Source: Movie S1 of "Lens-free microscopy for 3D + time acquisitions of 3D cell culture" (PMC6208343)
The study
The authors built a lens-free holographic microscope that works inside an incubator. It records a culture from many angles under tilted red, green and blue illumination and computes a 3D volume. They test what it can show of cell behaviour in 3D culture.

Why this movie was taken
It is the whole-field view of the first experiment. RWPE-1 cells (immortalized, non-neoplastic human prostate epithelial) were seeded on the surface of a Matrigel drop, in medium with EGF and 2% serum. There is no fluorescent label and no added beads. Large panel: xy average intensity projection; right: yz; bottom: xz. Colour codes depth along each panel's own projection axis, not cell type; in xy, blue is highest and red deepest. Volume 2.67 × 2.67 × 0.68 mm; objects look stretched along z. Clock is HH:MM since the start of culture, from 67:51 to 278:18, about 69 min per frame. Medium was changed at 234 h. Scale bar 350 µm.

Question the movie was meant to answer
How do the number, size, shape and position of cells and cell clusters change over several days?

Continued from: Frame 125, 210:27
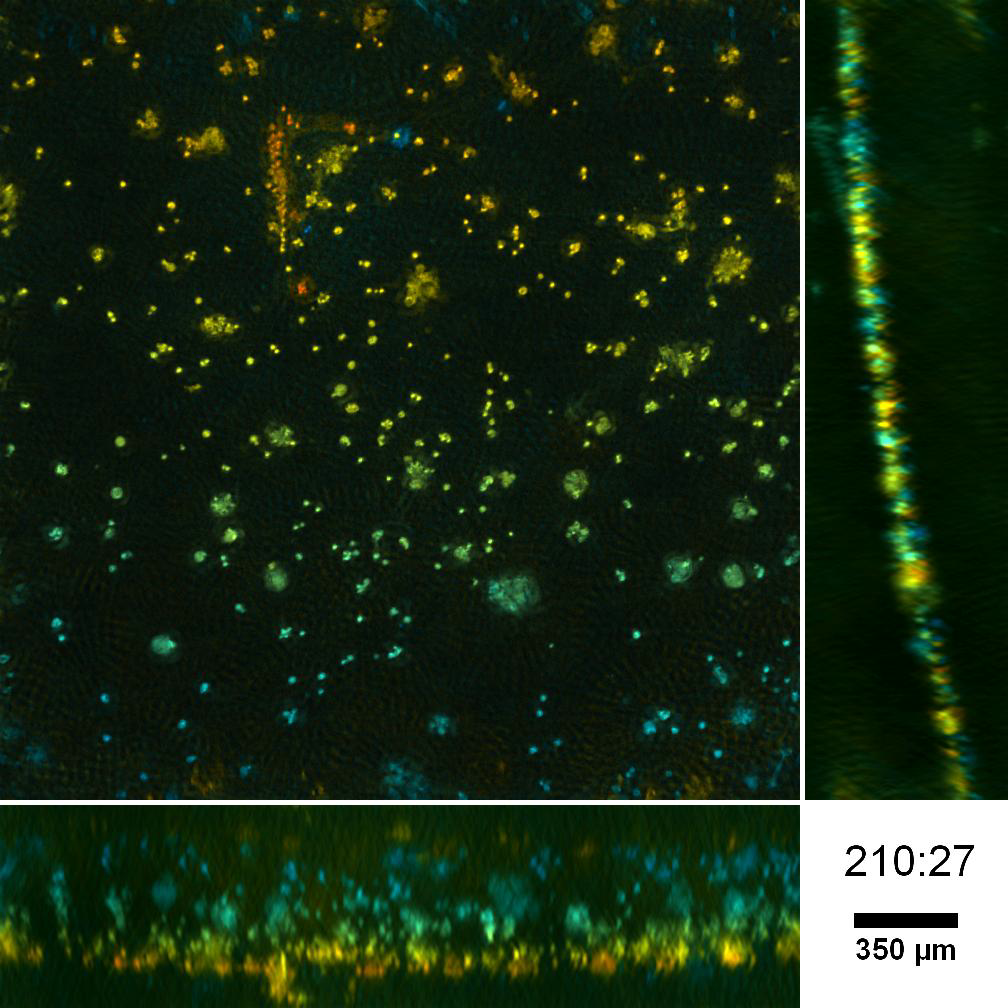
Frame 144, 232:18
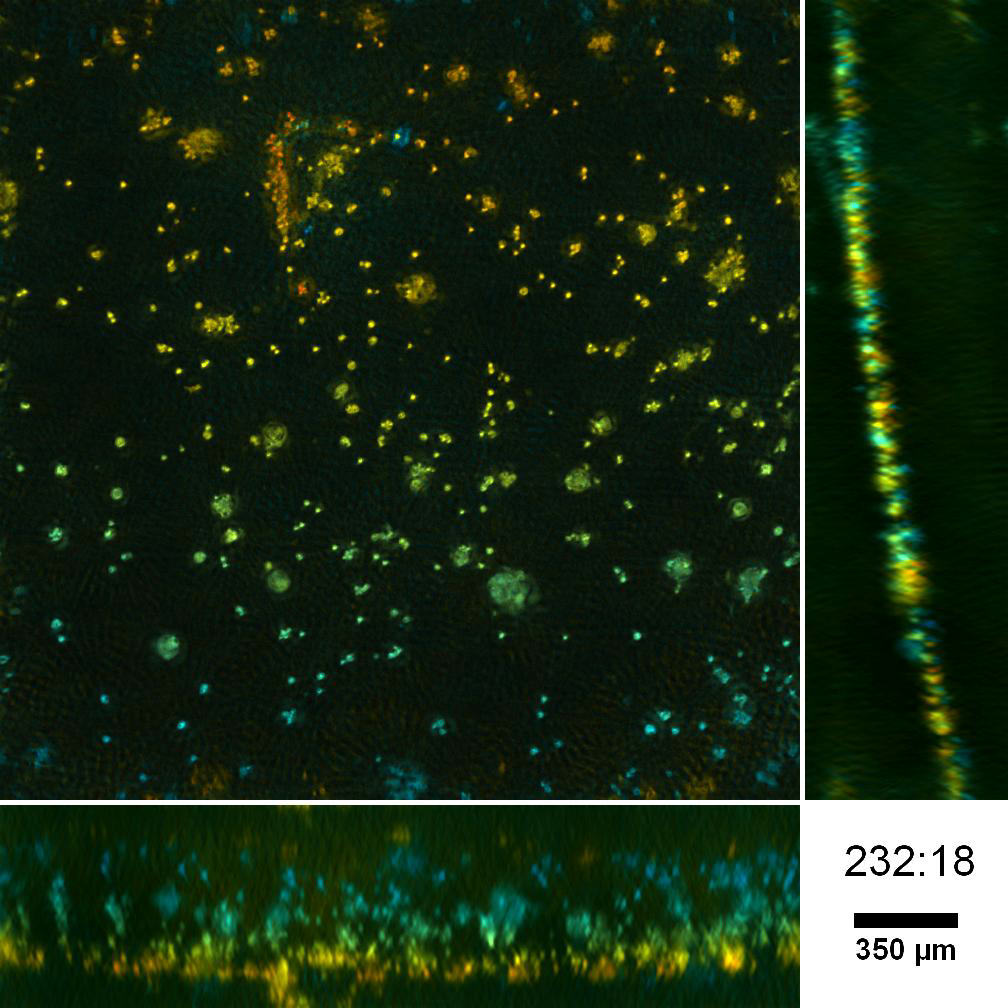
Clusters are switching in both directions between a contracted, rounded state and a spread, crawling one. High on the right flank, a smooth spheroid of about 85 µm elongates by 217:21, then opens by 221:57 into a star-shaped mass over 100 µm across that keeps its ragged edge. One lobe reaches the small group beside it, which is no longer separate afterwards, so recruitment adds to the spreading. The change is too fast for growth alone. Probably its outer cells loosened their junctions and pulled on the gel, since detachment would not give radiating lobes. Its neighbour sends a short process upslope later. This all precedes the 234 h medium change, so fresh medium did not trigger it.

Elsewhere tension wins. The irregular mid-slope mass rounds to roughly 120 µm, and the right-flank groups that had linked lose their strand, leaving one as a compact ball, so that bridge did not lead to fusion.

The cross-slope arm of the deep L-shaped line regains some bodies along the same band, while the other arm broadens. The fold is therefore a lasting feature that cells can leave and reoccupy. A few bodies on that arm take on shallow depth coding from about 214 h, probably because the deepest part now passes the volume's lower edge and wraps around.

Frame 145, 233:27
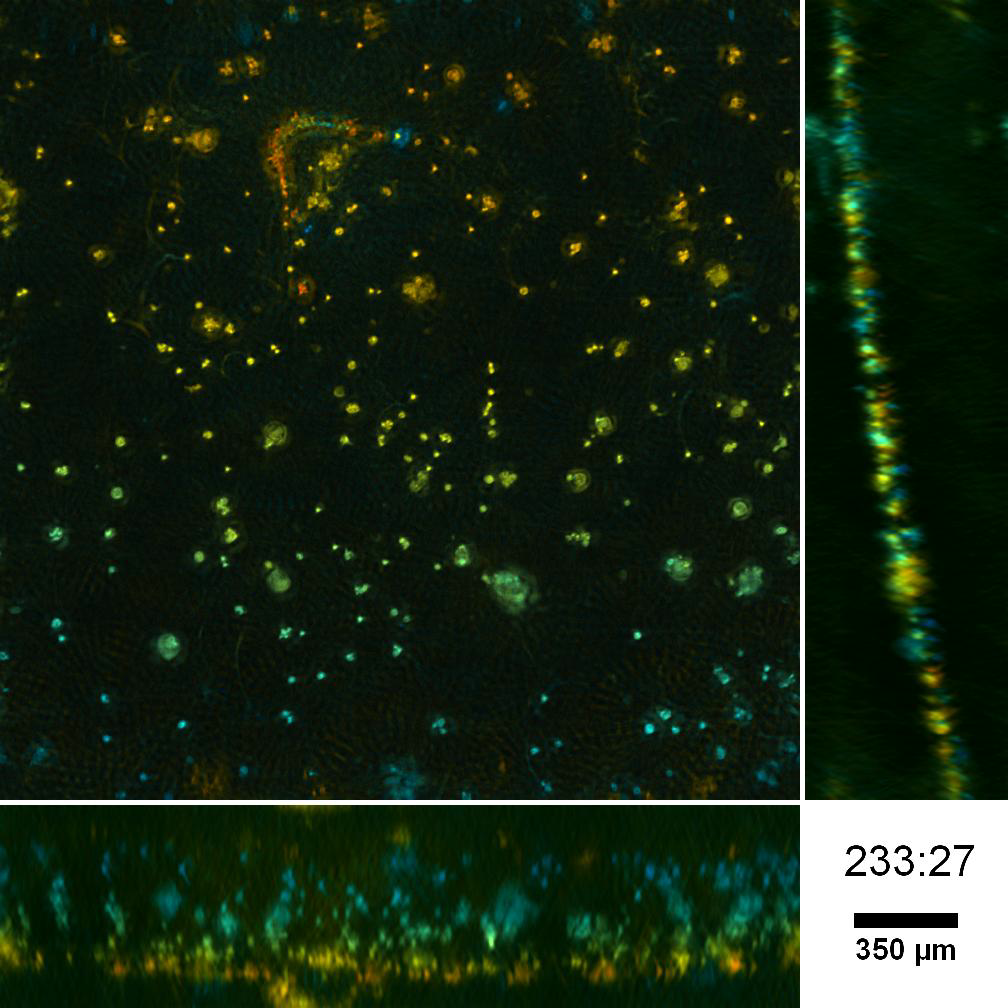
The culture has changed abruptly everywhere, probably because of the medium change recorded around 234 h. About a fifth of the separate bodies, mostly single cells and small groups, vanish in about 69 min, too fast and too widespread for migration or fusion, so fluid flow probably washed off weakly anchored or dead cells. Faint curved streaks fit drifting material smeared during acquisition, though fibres are possible; similar streaks near 167 h came without a comparable loss.

Loose clusters are trimmed or contracted to compact cores. The ragged right-flank cluster shrinks from about 140 to 80 µm, and the elongated group above it on the slope becomes a ball of about 65 µm with a few fragments beside it. Higher up, another cluster loses its process. Cell loss, contraction after cooling or shear, or both could explain this. Several smooth spheroids and the large high-slope aggregate stay in place, so they are probably better anchored.

The deep L-shaped line bends into an arch and its upslope end loses cells. The gel fold itself probably moved this time, perhaps under flow.

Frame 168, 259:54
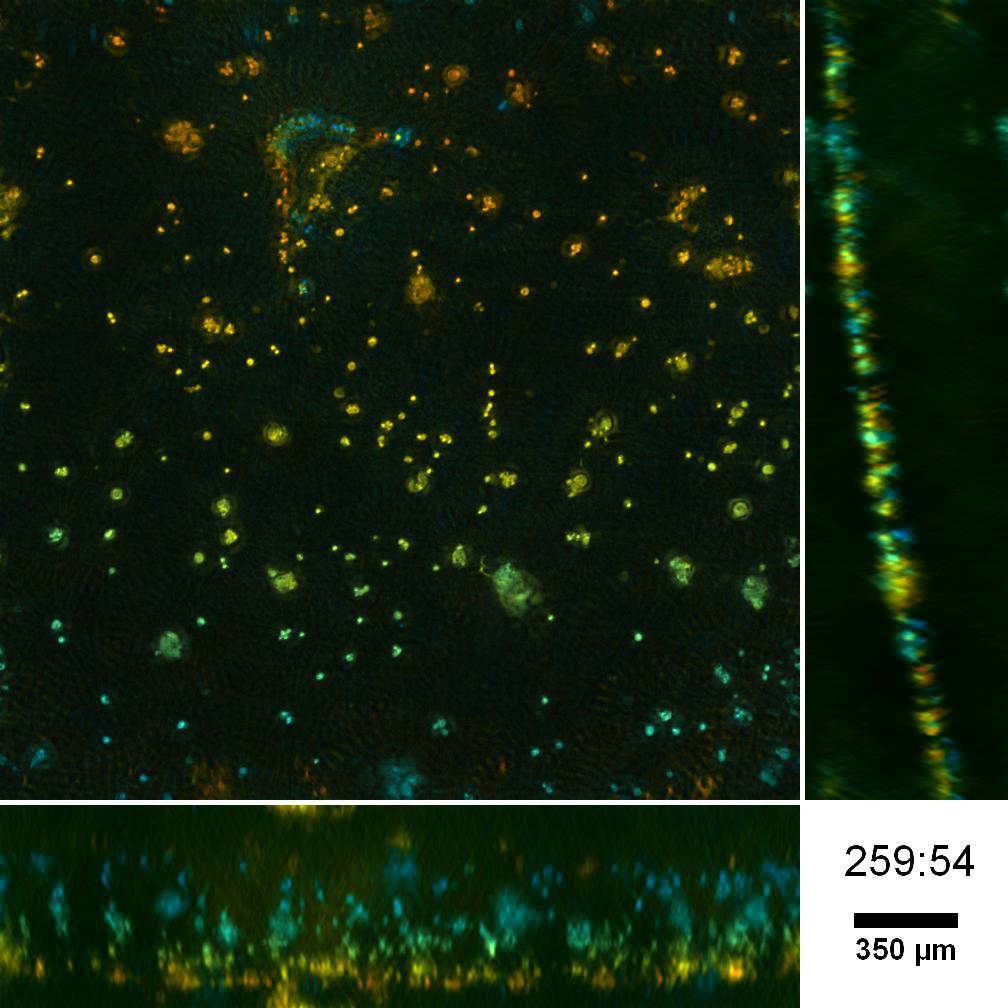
The surviving clusters are regaining their motility after the disturbance, so the contraction or trimming at 233:27 was not permanent. The right-flank cluster that had shrunk to about 80 µm opens again mostly between 238 and 247 h, reaching about 155 µm as a ragged, elongated mass, then holds that form. Its cells probably crawled outward or were joined by neighbours. Fresh EGF and serum may have helped, but it had spread before the change too. Low on the slope, a spheroid and the loose group beside it merge by 250:42 into one mass of about 130 µm, while the large high-slope aggregate puts out thin processes downslope.

The cleared areas have not refilled and the number of separate bodies is unchanged, so division has not visibly replaced the lost cells. The curved streaks are gone, favouring drifting material.

The whole sheet sits some 20–30 µm deeper, continuing a slow descent of more than 100 µm since about 98 h, from gel settling or stage drift. More of the deep arch takes on shallow depth coding, which is therefore probably wrap-around at the volume's lower edge, not cells climbing.

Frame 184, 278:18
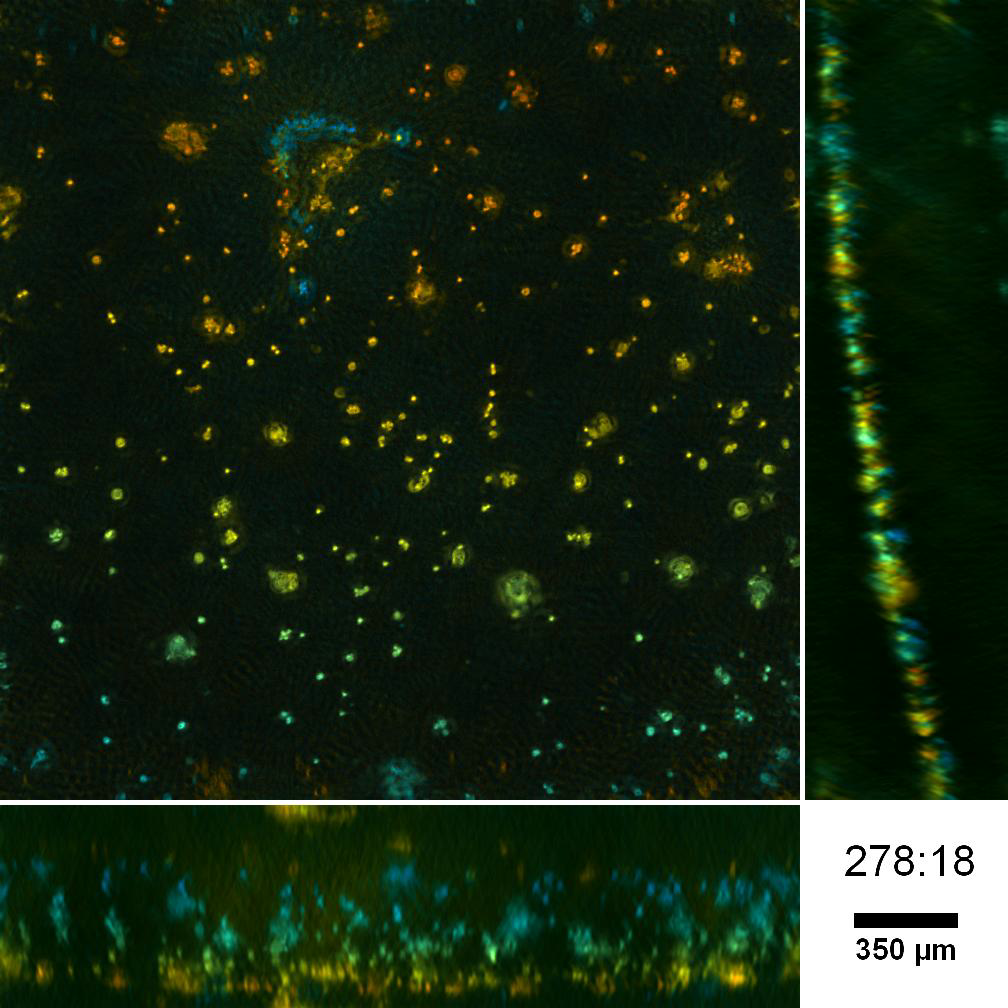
The big clusters are still cycling between spreading and contraction, now with less long-range travel, while most small bodies stay still. The large high-slope aggregate widens to about 180 µm as a lobed, ragged mass around 265–266 h, then withdraws its processes and rounds to about 150 µm within a few hours, nearly in place. Probably its edge cells pulled on the gel before actomyosin tension drew them back. Mid-slope, one rounded spheroid becomes elongated while its upslope neighbour loses its process, so they are not responding to one shared cue.

Single bodies, including a short row mid-slope, barely move or multiply over 18 h, as has been true of most since about 120 h; they may be quiescent or dead. Cleared areas remain sparse, so late growth in cluster size owes more to migration and merging than to obvious division.

The sheet sinks roughly another 20 µm as more of the arch switches to shallow coding, supporting wrap-around. Lumens remain unproven.

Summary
RWPE-1 cells on Matrigel build clusters largely by crawling, linking and contracting, presumably through integrin traction, E-cadherin adhesion and actomyosin tension, none of which is labelled. At 67:51 some 400 single cells and small groups lie along the sloping gel surface, and many of the small ones move. By 97:45 groups migrate toward each other, one travelling about 220 µm, and strands connect them. Two large high-slope aggregates fuse by about 102 h, and merging continues through 186:18, although single bodies are nearly static after about 120 h. Joining is reversible: strands break, and compact clusters spread again, as a right-flank spheroid does by 221:57. Clusters also lose material: one large spheroid disappears by 129:57, and a mid-slope mass loses half its area within one frame by 205:51, probably by detaching. A fold in the gel deepens from about 108 h, and cells fill it as an L-shaped track by 170 h. Around the 234 h medium change, about a fifth of the bodies vanish within one frame and loose clusters are trimmed or contract. Some survivors spread or merge by 259:54. At 278:18, fewer, mostly compact clusters remain beside nearly static single bodies. Division probably contributed, but no individual division was resolved.

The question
The movie answers it partly. Number rises slightly, from about 410 separate bodies to 450 near 86 h, falls to about 350 by 170 h, probably mainly through merging, then holds until about 275 remain at 233:27, probably after washout. Size becomes more uneven: mostly 20–70 µm bodies give way to aggregates of 100–170 µm alongside persistent single cells. Shape alternates between ragged, elongated and rounded (143:45, 232:18, 272:33), rather than maturing in one direction. Position changes by tens to hundreds of micrometres during migration, most actively before about 117 h, while the sheet stays thin apart from the deep track; its slow sinking from about 98 h onward is probably gel settling or stage drift. These counts come from separable bodies, not cells; division rates, viability and lumens remain unresolved.

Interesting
First, separated groups approach and bridge while nearby spheroids stay still. This could mean mechanical signalling through strained matrix; chemotaxis is possible. I am confident of the movement, unsure of the cue. Bead-tracked gel strain, laser cuts between groups and myosin inhibition would test it.

Second, compact clusters reopen and round up again, and neighbours can do opposite things at once. Rounding may therefore be a temporary balance of adhesion and traction, not completed acinar maturation. I am fairly confident of the reversibility, not the mechanism. Live E-cadherin and actin reporters, with EGF withdrawal or ROCK inhibition, would test it; lumen and polarity staining would check maturation.

Third, a gel fold beside a gathering cell group flattens and deepens before cells fill it as an L-shaped track; its cross-slope arm loses a large clump around 203 h and is later partly reoccupied along the same band. Cells may have pulled the fold and then been guided by it; passive gel settling or invasion is possible. I am fairly confident that the fold came first and confined the cells, not of what made it. Moulded grooves, labelled matrix and protease or myosin inhibitors would separate these, and nuclear tracking would show whether migration or division fills it.

